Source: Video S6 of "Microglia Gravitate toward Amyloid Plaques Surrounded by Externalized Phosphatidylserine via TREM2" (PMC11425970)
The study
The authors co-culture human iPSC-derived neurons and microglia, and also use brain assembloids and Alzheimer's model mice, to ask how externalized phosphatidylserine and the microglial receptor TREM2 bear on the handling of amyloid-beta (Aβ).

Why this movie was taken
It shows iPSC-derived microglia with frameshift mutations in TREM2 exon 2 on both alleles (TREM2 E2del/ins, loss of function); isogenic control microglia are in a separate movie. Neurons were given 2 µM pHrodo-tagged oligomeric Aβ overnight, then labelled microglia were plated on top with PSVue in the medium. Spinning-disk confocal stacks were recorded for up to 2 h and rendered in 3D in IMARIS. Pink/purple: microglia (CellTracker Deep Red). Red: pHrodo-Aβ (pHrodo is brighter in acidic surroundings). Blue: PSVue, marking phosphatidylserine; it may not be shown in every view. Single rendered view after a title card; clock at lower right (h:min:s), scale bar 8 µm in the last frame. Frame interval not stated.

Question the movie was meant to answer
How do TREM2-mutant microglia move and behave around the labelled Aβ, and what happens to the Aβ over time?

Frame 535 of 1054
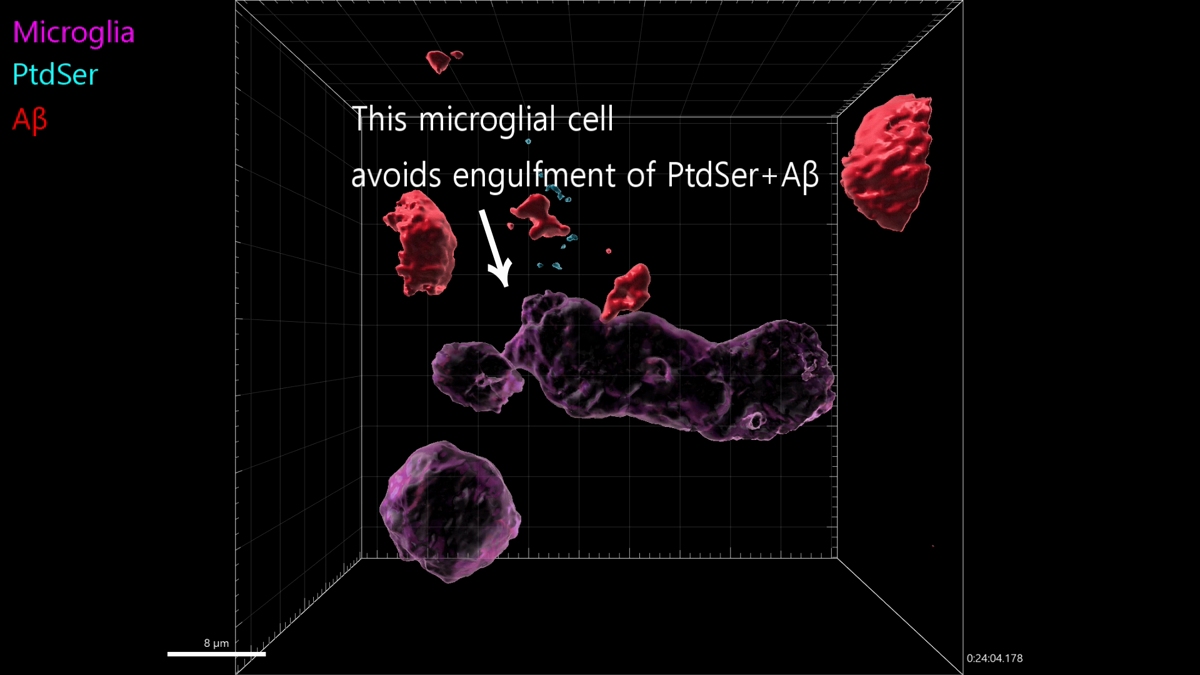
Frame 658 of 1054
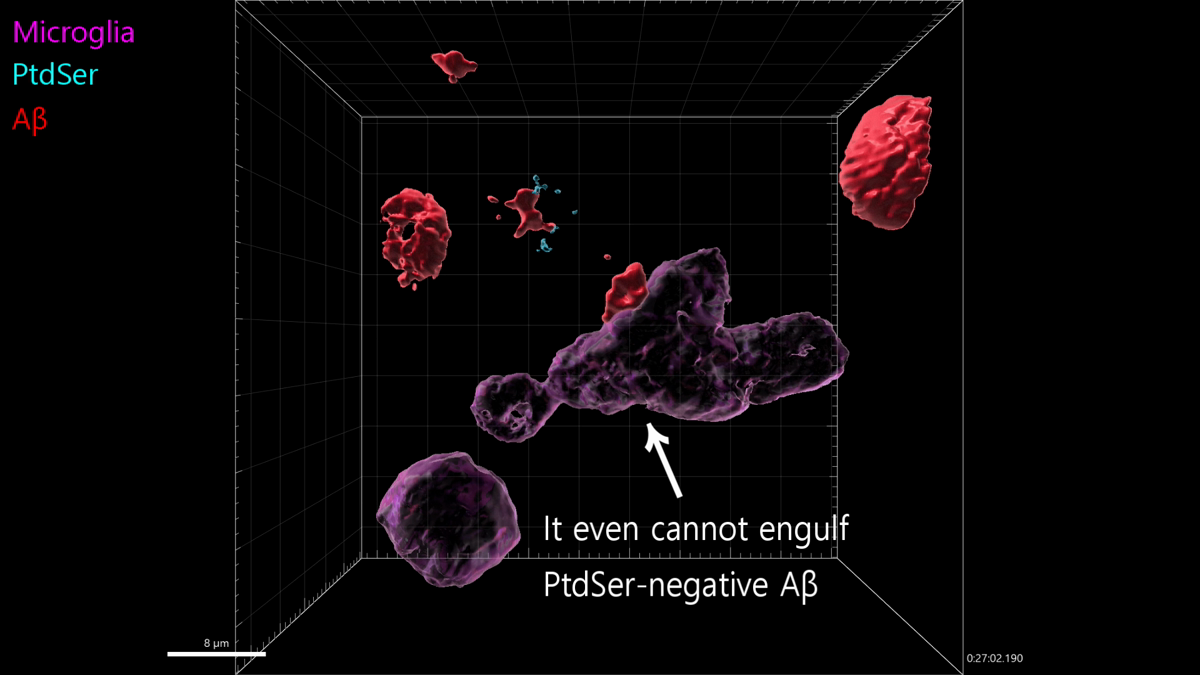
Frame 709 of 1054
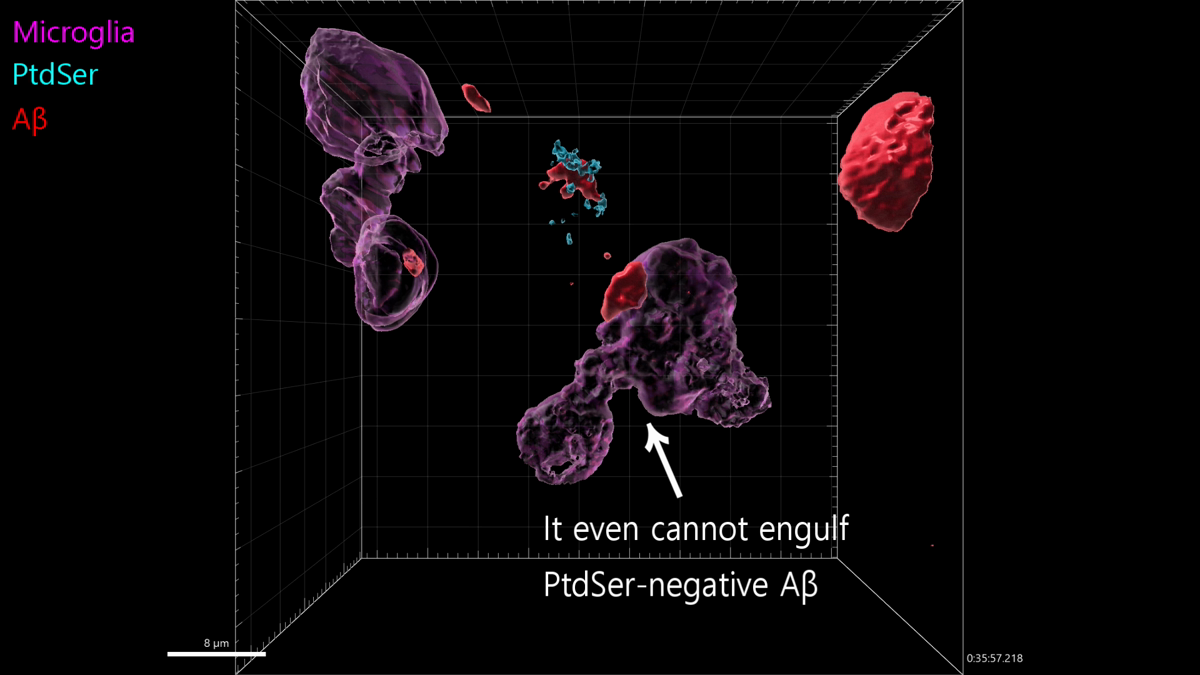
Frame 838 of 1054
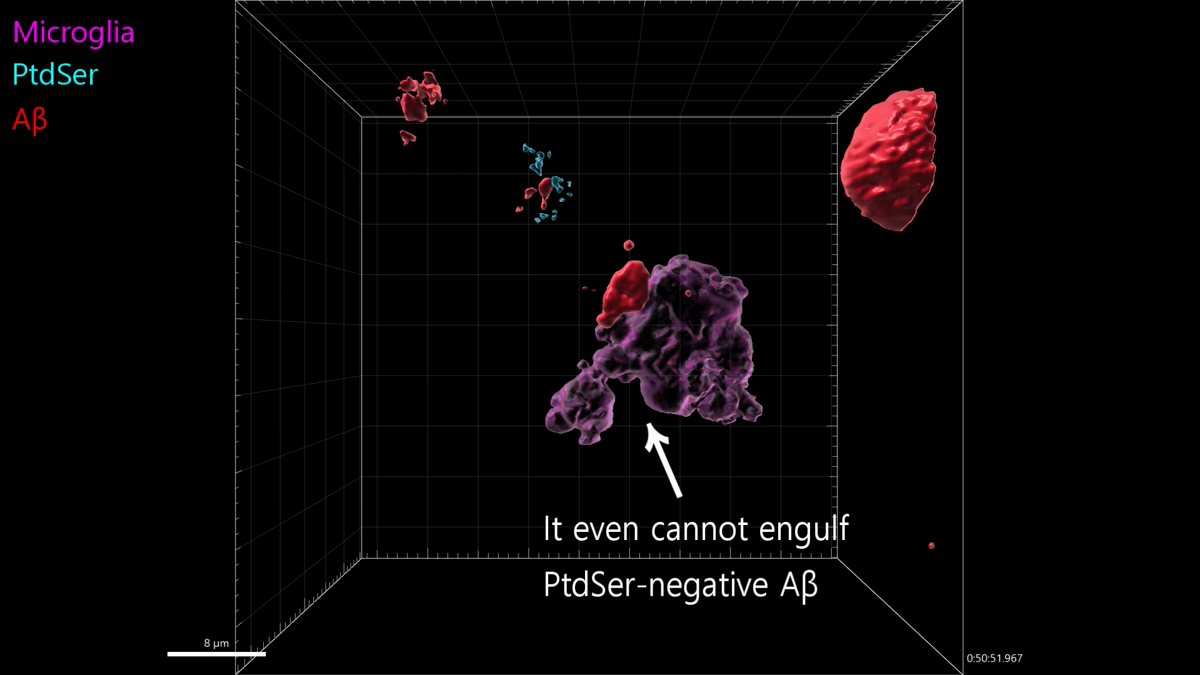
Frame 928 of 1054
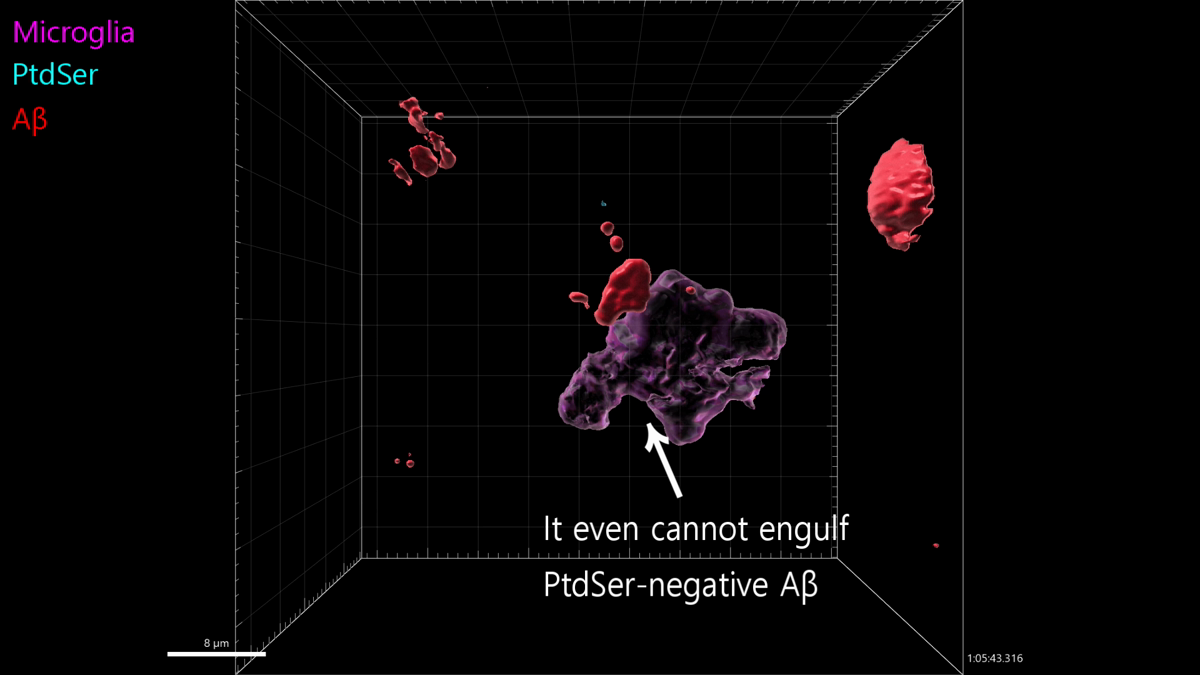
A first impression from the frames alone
The Aβ cluster beside the mutant cell changes from a ringed, porous form to a growing solid mass once contact is made. Seen: from about 6 to 21 min the small Aβ cluster keeps a similar size and usually a ringed or notched shape. The microglial cell abuts it at 24 min. By 27 min the hole has closed and the cluster is solid, and its pHrodo-bright area then grows to about 1.7 times its first-contact size while it stays outside the cell outline. Established: pHrodo reports acidity, and macrophages and microglia can acidify and attack large targets in sealed extracellular compartments (digestive exophagy). Inference: the mutant cell may acidify Aβ at the contact face without engulfing it, so rising pHrodo would mean extracellular acid delivery rather than absence of action. Continued neuronal acidification, compression by the cell or a depth shift remain possible.

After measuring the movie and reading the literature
Amyloid beside a mutant microglial cell grows, cause unproven
One amyloid clump touching a TREM2-mutant microglial cell fills in and enlarges over an hour, but it enlarges most on the side away from the cell and three of six clumps out of contact also enlarge, so the movie does not show that the cell is acidifying it.

What cannot be tested comes first: the movie shows rendered surfaces, not pHrodo intensity, and neurons are not drawn. The cause of any enlargement is therefore inferred, and everything below rests on one touched cluster in one movie.

The question is whether a microglial cell lacking TREM2, unable to swallow an Aβ cluster, acidifies it from outside. The observation holds. Across 27 volumes about three minutes apart, the cluster is ringed or notched to 21 min and solid from 24 min, when the cell outline reaches it. Its area rises from 1739 to 2968 px, x1.71, and the ratio survives two other colour cuts. The hole was nearly closed at 12 min too, so closure at contact may be chance.

The interpretation is not supported. Direction is the clearest test: the half away from the cell gains more at four of four cut angles, 781 against 421 px in one. Timing is weak: 26.3 +- 9.9 px/min before contact against 24.4 +- 1.0 after, but 13.0 +- 10.0 if the first point is kept. The best breakpoint is 42 min, yet a break forced at 24 min gives a steeper later slope.

Out-of-contact objects divide three of six. Three specks enlarge, one of them over 200 px from any cell until 75 min. The PSVue-positive cluster shrinks away, the upper-left cluster has no trend, and the right cluster loses area overall and is cut by its edge. So no large untouched cluster enlarges steadily, and two of the three growing specks lie close to the same cell. These count against my reading and for contact acidification. In the ApoE4 movie one free sphere enlarges 7.7-fold, far from the cell, another doubles and a third rises and falls.

I put contact-independent rise of the Aβ signal at about 55%, with neurons loaded overnight as a plausible source; acid-sensitive Aβ is known to accumulate in neurons (PMC7658065). Depth or threshold effects take about 22%, microglial acidification 13%, compression or gathering 10%.

The paper reports lack of engulfment. Fig 5d shows the larger cluster without marking it, Fig 6c shows the ApoE4 movie without measuring free Aβ, and the supplement text and Fig S9 do not address it. Extracellular digestion of Aβ by wild-type microglia is established elsewhere. Raw-stack intensity with a pH-insensitive Aβ label and a neuron-only field would settle it. The finding scores low.

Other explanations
1) Depth, focus, or surface-threshold effect: about 22%. FOR: isosurfaces only, threshold not stated in the passages read, the right cluster loses more than half its area within 6 min and is cut. AGAINST: target centroid stable to about 3 px and neighbours shrink meanwhile, against lateral drift or one global gain; z-shift untested. 2) Microglial acidification at the contact face (digestive exophagy): about 13%. FOR: hole closes at first apparent contact, apposition lasts 57 min, the only large cluster that enlarges steadily is the touched one (1 of 1 touched versus 0 of 3 large untouched), slope steeper after a forced 24 min hinge, and specks close to the cell enlarge. AGAINST: least enlargement on the microglial side, a remote speck (over 200 px) and an S8 sphere also enlarge, best hinge is 42 min. The cell could block spread on its side and acid could spread through a small cluster. 3) Compression or gathering of nearby Aβ: about 10%. FOR: a satellite briefly joins at 69 min. AGAINST: outline moves outward in all directions.

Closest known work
Nearest opened: PMC7658065, Aβ42-CypHer oligomers taken up by primary hippocampal neurons and accumulating in lysosomes in real time. Same: acid-sensitive Aβ signal rises without microglia. Differs: other dye, primary neurons, no microglia. What is left as new: only the description of one cluster beside one mutant cell. Also opened: PMC12997214, protocol for digestive exophagy of fibrillar Aβ by murine microglia; same idea of extracellular acid attack, differs in immobilised fibrils, wild-type cells and direct assays. It cites Jacquet et al. 2024, which I did not find or open. Not opened: PMC4813320 (abstract, macrophage lysosomal synapse on aggregated LDL), PMC11710528 (abstract opening, pHrodo-Aβ oligomers in neuronal and glial lines).

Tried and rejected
First red mask lost shaded areas and a box clipped the cluster; replaced by a hue ratio and connected components. Checked repeated frames, lateral drift, colour cut-off and truncation. One script failed on a syntax error, rerun as a check. The red speck inside the cell outline enlarges (about 22 to 78 px) but stays at (687-690, 288-293) from 42 to 81 min while the outline reshapes; this favours an object above or below the cell, though uptake is not excluded. My first claim that untouched objects grow in general was too wide: the count is 3 of 6, so I lowered the probability from 70% to 55%. S5 areas were rejected as a control because uptake, motion and new arrivals are mixed.

